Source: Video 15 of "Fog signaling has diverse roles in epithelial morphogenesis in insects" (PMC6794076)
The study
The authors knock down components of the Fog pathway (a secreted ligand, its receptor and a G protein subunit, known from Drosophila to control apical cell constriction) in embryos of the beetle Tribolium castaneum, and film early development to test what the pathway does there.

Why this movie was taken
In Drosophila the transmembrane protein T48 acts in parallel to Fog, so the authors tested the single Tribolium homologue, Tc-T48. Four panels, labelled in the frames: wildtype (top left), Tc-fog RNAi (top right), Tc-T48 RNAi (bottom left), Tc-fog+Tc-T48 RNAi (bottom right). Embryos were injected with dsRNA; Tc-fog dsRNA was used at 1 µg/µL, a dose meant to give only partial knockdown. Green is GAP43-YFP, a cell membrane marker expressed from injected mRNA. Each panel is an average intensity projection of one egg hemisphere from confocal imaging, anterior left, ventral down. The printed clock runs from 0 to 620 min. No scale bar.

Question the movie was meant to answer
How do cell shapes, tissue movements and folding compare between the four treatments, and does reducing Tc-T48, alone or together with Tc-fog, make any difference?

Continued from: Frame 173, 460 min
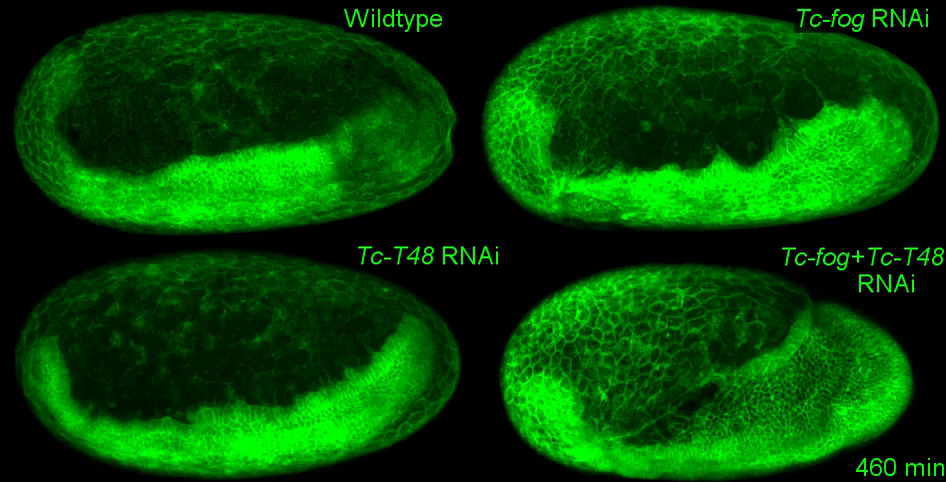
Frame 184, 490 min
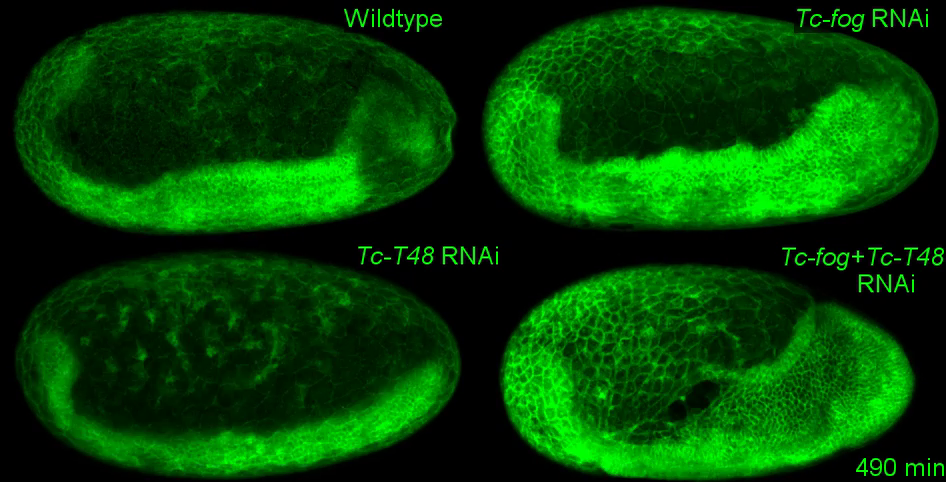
The serosa closes the *Tc-fog* RNAi window: a sliver remains at 470 min, a pinpoint at 480 min and none at 490 min, so residual Fog finally permits full enclosure, well over 100 min after wildtype. The dorsal edge of its germ band also loses its points by 480–490 min, as if tethers slacken or release. In the Tc-T48 RNAi embryo, the edge is drawn into points with fine strands reaching dorsally at 470 min; by 480 min most strands are gone and the edge is smooth. What such strands attach to, amnion, serosa or yolk membrane, is unresolved. The wildtype band creeps posteriorly and its deep patch becomes a better-defined curved tail. Tc-T48 RNAi alone still shows no clear defect.

In the double knockdown, the rudiment surges forward at 470 min, flattening the notch and squeezing the gap at the oblique fold shut, then recoils by 480 min, again suggesting yolk movement. Two rounded gaps reopen there by 480 min and enlarge, so forward movement closes the opening and recoil pulls it apart. They may be pockets beneath the fold or tears from strain. Head tissue extends up the anterior pole, so axial movement continues. The posterior rudiment remains uncovered.

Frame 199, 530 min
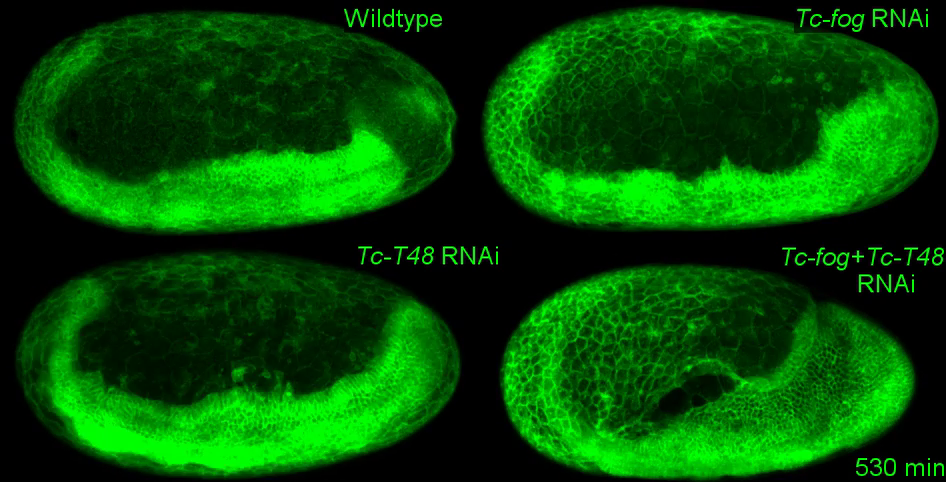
The germ bands keep bending around the egg's ends, but much of this interval is back-and-forth movement. The Tc-T48 RNAi band widens in view at 500 min, narrows, then broadens abruptly by 530 min, exposing a paler dorsal strip, with head and tail both higher up the poles. Growth cannot reverse so quickly, so the band is probably rolling or being pushed; normal germbands pulse and rotate within the serosa at this stage (PMC6047830). Rounded cells of unknown identity sit along its edge, with no clear defect. The wildtype band advances posteriorly and its end turns dorsally.

The Tc-fog RNAi edge is drawn into points again at 500 min, and a few persist, so its tethers had slackened rather than all been released; its tail narrows into a steeper bend.

In the double knockdown, another forward surge at 510 min squeezes the gaps almost shut. After recoil they reopen larger, separated by thin strands beneath an arched fold edge. Strain evidently opens them. In a companion movie of a Tc-fog RNAi embryo, an opening without nuclei spreads between serosa and rudiment, so a separation of the sheet that exposes yolk is more likely here than a covered pocket. The posterior rudiment stays uncovered.

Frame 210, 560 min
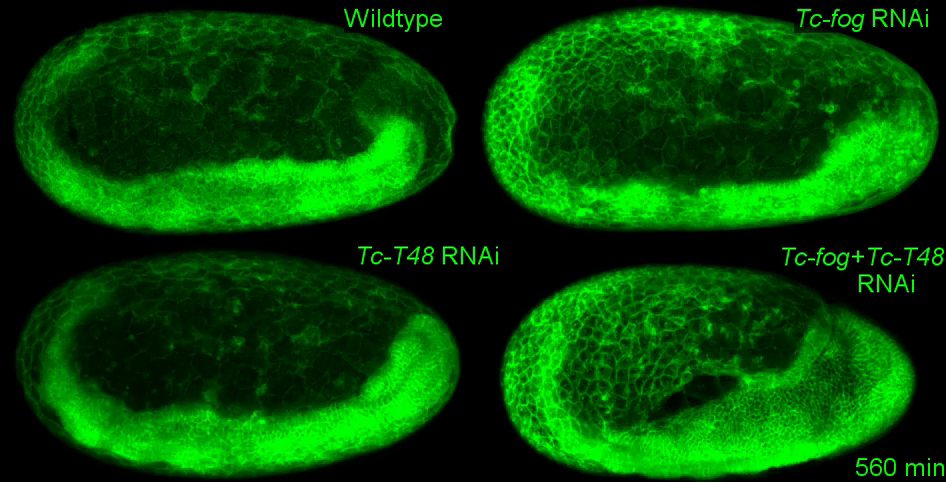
The germ bands keep narrowing and lengthening around the posterior pole, with the embryos' dorsal edges now more relaxed. The wildtype tail advances quickly by 540 min, then turns dorsally, ending as a blunt, curled tip while the deep patch beside it shrinks. This suggests that the deeper tissue joins the visible tail, although rolling could also bring it into view. In the Tc-T48 RNAi embryo, the broad flank and pale strip shrink by 540 min and the edge becomes smoother, supporting rolling or yolk movement at 530 min; its band still shows no clear defect. The Tc-fog RNAi edge holds its points until about 540 min, then loses most by 560 min, probably as tethers slacken or release.

In the double knockdown, the opening lengthens and flattens into a slit, as does the arched fold edge above it. The smallest chamber shrinks, but thin partitions still divide the larger ones; these may be outlines of yolk globules seen through the opening rather than bridges holding it together. The posterior rudiment stays uncovered, so the fold still has not rescued enclosure; unequal Fog loss remains possible.

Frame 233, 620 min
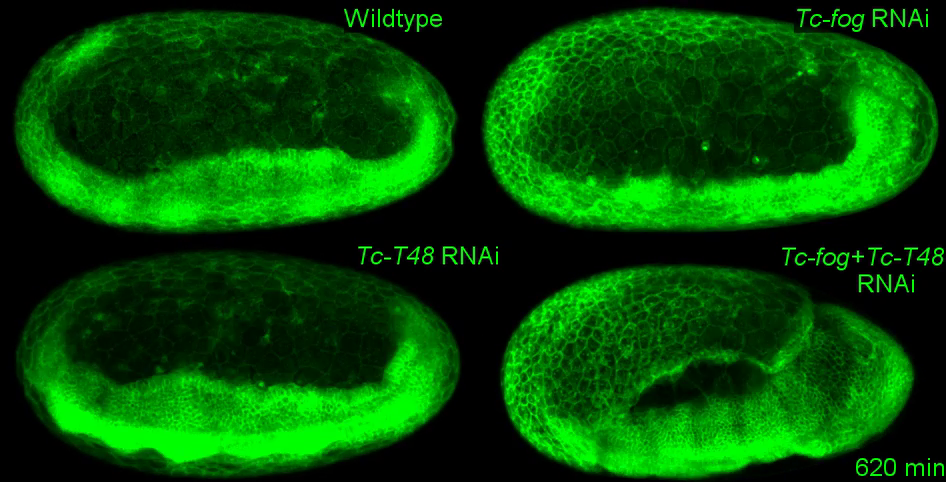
The germ bands finish the movie wrapped around the posterior pole, apparently still extending. The wildtype tail straightens from its curl by 570–580 min, then thins against the pole as head signal strengthens anterodorsally. The *Tc-fog* RNAi tail swings upright by 570 min and then hugs the pole, so this embryo largely recovers the normal layout, though late. The Tc-T48 RNAi tail does the same around 580 min. From 600 min its band exposes a bright, scalloped ventral edge with serosa outside it, probably because the embryo rolls within the egg; no defect is clear.

In the double knockdown, the slit widens into an oval beneath the arched fold, still crossed by thin partitions, and the dorsal notch sharpens. Regular transverse bands, clear from 570 min, spread along the rudiment and persist, unlike the reversible ones at 400 min, so they may be segmental grooves, although compression remains possible. Its posterior stays uncovered to the end. Tc-fog RNAi alone gives the same picture in a companion movie: exposed rudiment, a widening opening beside the serosa and later segment-like blocks. Tc-T48 therefore looks dispensable alone, and this single double-knockdown embryo gives no secure evidence that it matters when Fog is low.

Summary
The *Tribolium* blastoderm, a uniform epithelium at 0 min, separates into thin, spreading serosa and a condensing germ rudiment. In wildtype, the posterior pole flattens by about 50 min, forms a cleft by 200 min and is hooded by the amniotic fold by 220 min. The serosa closes over the rudiment by about 350 min; the germ band then narrows, lengthens and wraps around both poles by 620 min. The Tc-T48 RNAi embryo follows this course closely.

With Tc-fog RNAi, the pole stays blunt and anterior cells widen slowly. A hood forms by about 300 min, 80–90 min late, the window closes only at about 480–490 min, and the germ band reaches a nearly normal layout. The double-knockdown embryo begins similarly but never covers its posterior; it forms only a misplaced dorsal fold after 400 min, and an opening appears beside that fold from 450 min. Fog probably promotes posterior bending by apical constriction, with serosal spreading assisting closure, but neither myosin nor force was observed.

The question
The movie answers this partly. Tc-T48 RNAi alone makes no clear difference: its cells start about 1.5 times larger in area but are similar by 160 min, folding at 220 min and closure by about 340 min match wildtype, and the germ band extends to 620 min, although knockdown efficiency is not shown. Reduced Fog weakens and delays condensation, serosal spreading and folding, clearly at 220 min. Until about 280 min, adding Tc-T48 RNAi has no evident extra effect. At 370 min the Tc-fog RNAi embryo is closing its hood while the double-knockdown posterior is an uncovered dome, as it remains at 620 min. Taken alone, this pair could mean that Tc-T48 supports folding when Fog is low. However, Tc-fog RNAi embryos in companion movies, possibly more strongly depleted, also leave the posterior exposed, and one opens a similar gap. Deeper Fog loss would explain the difference, so an added Tc-T48 effect is not established.

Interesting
1. Anterior cells enlarge about twofold in wildtype by 200 min but only 1.2–1.3-fold when Fog is reduced, before any window closes. Fog could act in serosa directly, or failed folding could remove the pull on it. The Tc-fog RNAi serosa does thin later, so flattening is delayed, not blocked. The difference is fairly clear; its cause is not. Laser cuts at the border and serosa-specific Fog pathway disruption would help separate these.

2. The uncovered double-knockdown rudiment acquires regular transverse bands (570–620 min) and its head tissue still reaches the anterior pole (460 min). A companion Tc-fog RNAi embryo with an exposed posterior also divides into segment-like blocks. Segmentation and some axial movement may therefore not require normal enclosure. Confidence is moderate for both, since compression could make bands; Engrailed or *wingless* staining and cell tracking would test this.

3. Germ band edges are drawn into points that vanish and return (Tc-fog RNAi, 460–540 min; also Tc-T48 RNAi, 470 min). They may be attachments to amnion, serosa or yolk membrane that tighten and slacken as yolk and germ band pulse. Confidence is moderate for tension and low for the partner; laser ablation and imaging of tissue-specific markers could identify it.

